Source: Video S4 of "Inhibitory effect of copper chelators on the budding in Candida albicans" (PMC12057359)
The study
C. albicans can grow as single budding yeast cells or as filamentous hyphae. The authors screened microbial extracts for small molecules that disturb this dimorphism, and used time-lapse microscopy to follow how the fungus grows with different compounds.

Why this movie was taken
C. albicans (strain JCM1542) was seeded in MOPS-RPMI, a medium in which this fungus normally forms hyphae, with 3 µM farnesol, a quorum-sensing molecule that C. albicans itself produces. It is the farnesol-only condition, to be compared with farnesol plus a screened compound in another movie. Single panel, label-free greyscale images from a Keyence BZ-X810 microscope with a stage-top chamber; no fluorescent marker. One image every 15 min from 0 to 19 h 45 min after the start of culture, played at 8 frames per second; the printed clock is hh:mm. About 56 of the 80 frames are distinct. No scale is given.

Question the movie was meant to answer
In what form do the cells grow in this medium when farnesol is present, and how does the population change over time?

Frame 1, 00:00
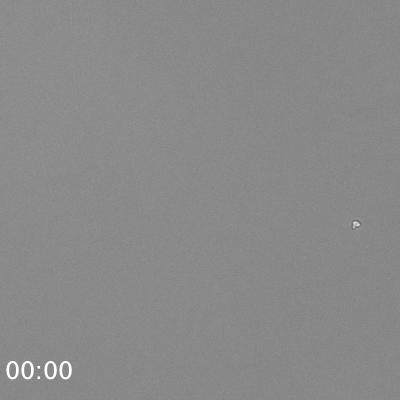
Candida albicans is a fungus that chooses between two ways of building its wall. A yeast cell swells out a bud, divides and separates, while a hypha keeps wall growth focused at one tip and extends as a tube whose compartments stay joined. In other work, neutral, nutrient-limited media such as MOPS-RPMI favour hyphae, largely through Ras1, the adenylyl cyclase Cyr1, PKA and the transcription factor Efg1, together with relief of repression by Nrg1. Farnesol, which the fungus secretes as it becomes crowded, opposes this by acting on Ras1-Cyr1 and blocking the loss of Nrg1 (PMC3139633). The movie asks whether 3 µM, roughly a tenth of the concentration that dense cultures secrete (mean about 36 µM, PMC7559060), holds cells in the yeast form in a medium that pushes the other way.

At the start only one small, refractile, slightly lobed body is in focus. It is probably a yeast cell with a bud, or two or three cells stuck together; the resolution cannot separate these. It carries no germ tube, so filamentation has not visibly begun. One field at time zero says little about the inoculum, because freshly seeded cells may not yet have settled to the focal plane. If the culture really is this dilute, the cells' own farnesol should be negligible, leaving the added dose as the main signal.

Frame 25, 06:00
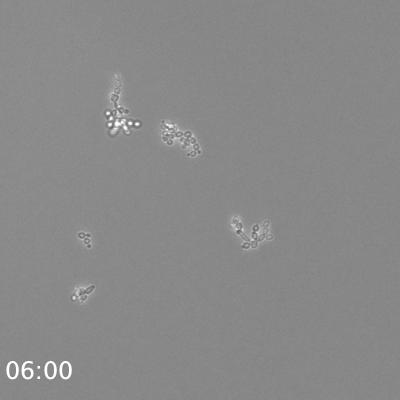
The cells elongate only briefly, then commit to yeast-like budding, and they do not all take the same route. In the lineage that stays in place throughout, a cell carries a tube by 1:00 to 1:30 that hardly lengthens up to 2:00. From 2:15 its far end rounds into a bud set off by a constriction, and further ovoid buds form there and along the filament, making a cluster by 6 h. A second anchored cell extends its tube for slightly longer, but its mother body buds directly from 2:15 and the tube tip becomes a bud by 3 h. Other cells form no long tube: the body present at 0 h becomes a short branched group of ovoid cells, and a neighbour grows as a branching chain of oval cells pinched at their joints, which looks pseudohyphal.

Tip-focused growth therefore started in some cells but was not sustained. In the paper's vehicle-only movie, which begins at 6 h, cells instead carry thin, even-width tubes that go on to become long hyphae. That fits farnesol holding down cAMP-PKA signalling and keeping Nrg1 in place, although neither is visible here, and the early tubes may be germ tubes or elongated pseudohyphal buds.

Attachment is partial. Daughters cling together, yet groups drift in and out of view, and between 5:30 and 5:45 the second lineage loses most of its filament and buds, leaving only a few cells behind.

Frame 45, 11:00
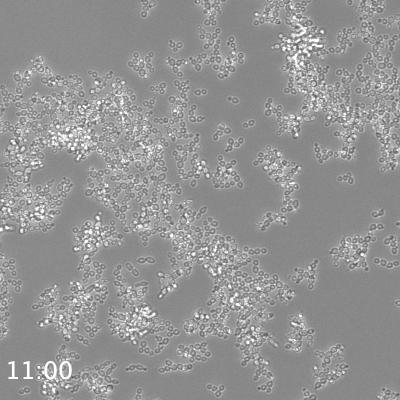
The population is now multiplying almost entirely as yeast, with buds producing buds and no lineage returning to sustained tip growth. A few dozen clustered cells at 6 h have become dense, merging sheets of roughly a thousand or more round to ovoid cells by 11 h, with bright, out-of-focus cells where the clusters pile up in layers. A few elongated cells and short chains persist, but no long hyphae are visible.

The pace is what steady budding would give. The floor area covered by cells grows about 20-fold in these 5 h, a doubling roughly every 70 min, and the 1.7-fold gain between 10:15 and 11:00 is no faster than the gain between 8 and 9 h. Drifting groups reshuffle the field from image to image and make single intervals uneven, but extra settling is not needed to explain the overall rise. Area undercounts stacked cells, so true division could be somewhat faster. The small free pairs and short chains suggest that daughters or clumps detach and start new clusters, although many stay together.

Growth clearly continues, so farnesol at this dose is not simply stopping proliferation. Probably low cAMP-PKA output and Nrg1 repression keep the cells in the yeast programme, and the crowd's own farnesol may now reinforce the added dose.

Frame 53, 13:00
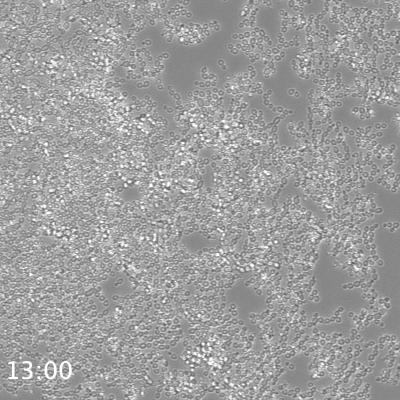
The yeast cells keep budding and fill most of the remaining open floor, so the separate clusters of 11 h have become an almost continuous, partly layered lawn by 13 h. Coverage rises from about half of the floor to about four fifths, less than one doubling, although the earlier pace would have allowed one and a half to two. As open floor runs out, the missing gain probably goes into overlap and upward stacking, but slower division is also possible. Neighbouring cells also change place almost everywhere between 15 min images, so loosely attached rafts are sliding or settling, and coverage is not a clean measure of division rate.

The lawn's margins are the most telling places, because hyphae would project into the open gaps there, as they do at cluster edges in the paper's vehicle-only movie. Here they are lined by round to ovoid cells, budded pairs and short chains. In the thickest areas, overlap and blur make cell shape unreliable, so a few buried filaments cannot be excluded.

Yeast growth thus persists even as crowding rises. The denser population is probably adding its own farnesol, although the nutrients must also be falling, and neither is measured here. No arrest is evident yet.

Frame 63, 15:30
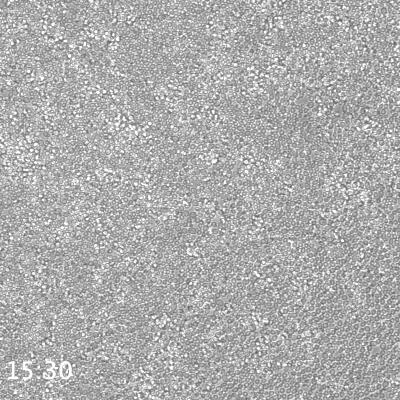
The yeast population reaches confluence, closing the last open floor without turning to hyphal growth. Most of the broad gaps shrink or vanish by 13:30, small ones linger until 14:30, and by 14:45 the lawn is continuous. Budding could close the gaps unaided: coverage rises only about a tenth in the first half hour, less than the earlier doubling time of about 70 min would allow. Cells still change neighbours between images, so sliding probably helped to spread them into the gaps.

By 15:30 round to ovoid cells are packed side by side, with brighter cells scattered at other focal levels. A few elongated bodies appear around 13:45, but no network of filaments follows. A short buried hypha could be missed, but long ones probably would not: in the paper's vehicle-only movie, hyphae still show as dark tracks through a confluent yeast lawn.

With the floor full, coverage can no longer report growth; the field keeps brightening, which suggests that cells are being added in depth. Nutrient depletion and self-made farnesol probably both rise here, and either could help hold the yeast form. In that vehicle-only movie, too, yeast cells bud in great numbers from the hyphae as the field fills, so late yeast growth is not evidence for the added dose alone. The lack of hyphae beneath it is the more telling difference.

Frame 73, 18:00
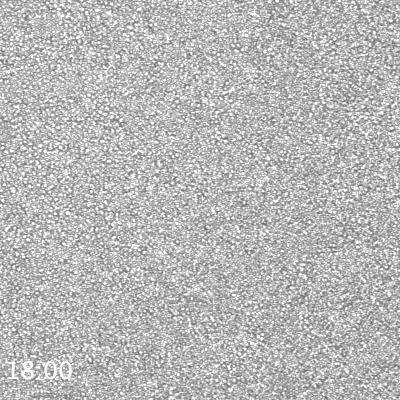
The yeast lawn is now thickening instead of spreading. At 15:30 much of it was a single sheet of resolvable round cells, with brighter cells scattered above or below it in patches. By about 16:45 those patches have largely merged, and by 18:00 the whole field, including the formerly tidy single-layer areas, has the coarse, bright grain of overlapping cells. Sharpness flickers with focus, but the field brightens almost steadily across the interval regardless, which favours real layering. Buds with no free floor are probably pushed upward while suspended yeast settle on top.

The cells also begin to hold their places. Until about 16:00 one image shares almost no pattern with the next; after that a weak resemblance appears and grows, as if the packed cells are starting to jam.

No filaments or bundles emerge. Overlap hides most cell outlines and short hyphae could be missed, but none of the long dark tracks that hyphae leave through the lawn in the vehicle-only movie is present. In other work, hyphae and their adhesins brace mature Candida biofilms, so this layer is probably closer to a packed yeast sediment.

Brightness is only an indirect gauge of depth, so it shows that material is still accumulating but gives no division rate.

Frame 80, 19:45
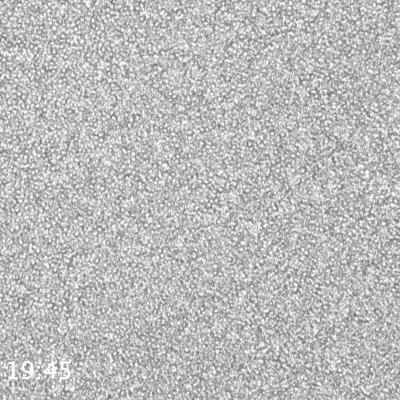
The yeast lawn is approaching a plateau. It still fills the view at 19:45, with no gaps reopening and no filaments crossing it. The field goes on brightening until about 19:15 and then levels off, at roughly a third of the earlier rate overall. The alternating soft and sharp grain is mostly focus rather than biology. Successive images now resemble each other more than at any time since the lawn closed, though still weakly, and the likeness is lost within 45 min, so the packed cells probably shift less but have not locked in place. The cells may be nearing stationary phase as nutrients run down, but brightness may also stop responding once the layers are deep, and continued budding within them cannot be excluded.

Over the whole movie, some cells elongated briefly, then all that could be followed multiplied as budding yeast, from a few groups to a confluent, probably layered lawn. Farnesol at 3 µM was therefore compatible with proliferation while hyphal growth stayed minimal. The paper's vehicle-only movie, where cells form long branching hyphae in the same medium, supports attributing this to farnesol. The two cultures are not matched in timing, so the early budding, before crowding, is the more informative period for comparison with the added compound.

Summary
Candida albicans either buds as separable yeast or keeps wall growth at one tip to form hyphae. In other work, MOPS-RPMI favours hyphae through Ras1-Cyr1-PKA and Efg1, while farnesol opposes their initiation by acting on Ras1-Cyr1 and sustaining Nrg1 repression (PMC3139633). None of these molecules is visible here.

At 00:00 one small, lobed body is in focus, without a germ tube. The lineage followed throughout carried a short tube by 1:00 to 1:30, which stalled and rounded into a bud from 2:15; budding had built a cluster by 6 h. A second lineage did much the same, while other groups budded as ovoid cells or pinched, branching chains without a long tube. Round to ovoid cells then doubled their covered area about every 70 min to 11:00, formed a nearly continuous lawn by 13:00 and closed it by 14:45. Drifting groups reshuffled the field, but the overall rise fits budding. The full lawn then brightened steadily to 18:00, probably by layering, and more slowly towards 19:45.

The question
With 3 µM farnesol, the cells grow predominantly as budding yeast after a brief early elongation in some of them, and the population rises from a few groups to a confluent lawn. The movie answers the form question clearly until about 13:00, when round to ovoid cells, budded pairs and short chains line the open gaps, where hyphae would be easiest to see. Later, short or buried filaments could be missed, but a network of long hyphae is unlikely, because in the vehicle-only movie hyphae remain visible as dark tracks through a confluent lawn. That control forms long branching hyphae from 6 h on, which supports farnesol as the cause. It starts at 6 h and reaches confluence about 5 h later than this culture, so the two are not matched for timing or density, and early tube formation cannot be compared. Coverage and brightness give only rough growth rates.

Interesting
1. An early tube ended in buds by 3 h, while neighbours never made one. Polarised growth may start before farnesol signalling takes hold, or these may be pseudohyphal buds. I am confident of the shape change, but not of its cause. Septin and wall staining, an HWP1 reporter, and farnesol preincubation or dose steps would help.

2. Clusters hold together yet shift between images, and one lineage lost most of its cells between 5:30 and 5:45. Cell-to-cell attachment may outlast weak anchorage to the floor, perhaps through incomplete septum separation or adhesins. In the vehicle-only movie the hyphal colonies stay in place, so losing hyphae may mean losing anchorage. I am fairly sure of the movement, but not of the mechanism. Gentle flow, chitin staining, and chitinase or adhesin mutants could separate these.

3. The vehicle-only culture also ends in a dense yeast lawn, budded from its hyphae. Crowding, through self-made farnesol or falling nutrients, may push both cultures towards yeast, so that added farnesol mainly removes the hyphal stage that comes first. In other work farnesol does induce such lateral yeast (PMC8139900). Confidence in the shape difference is high and in the cause low. Constant medium flow, or a strain that makes no farnesol, with a PKA or NRG1 reporter, would test it.

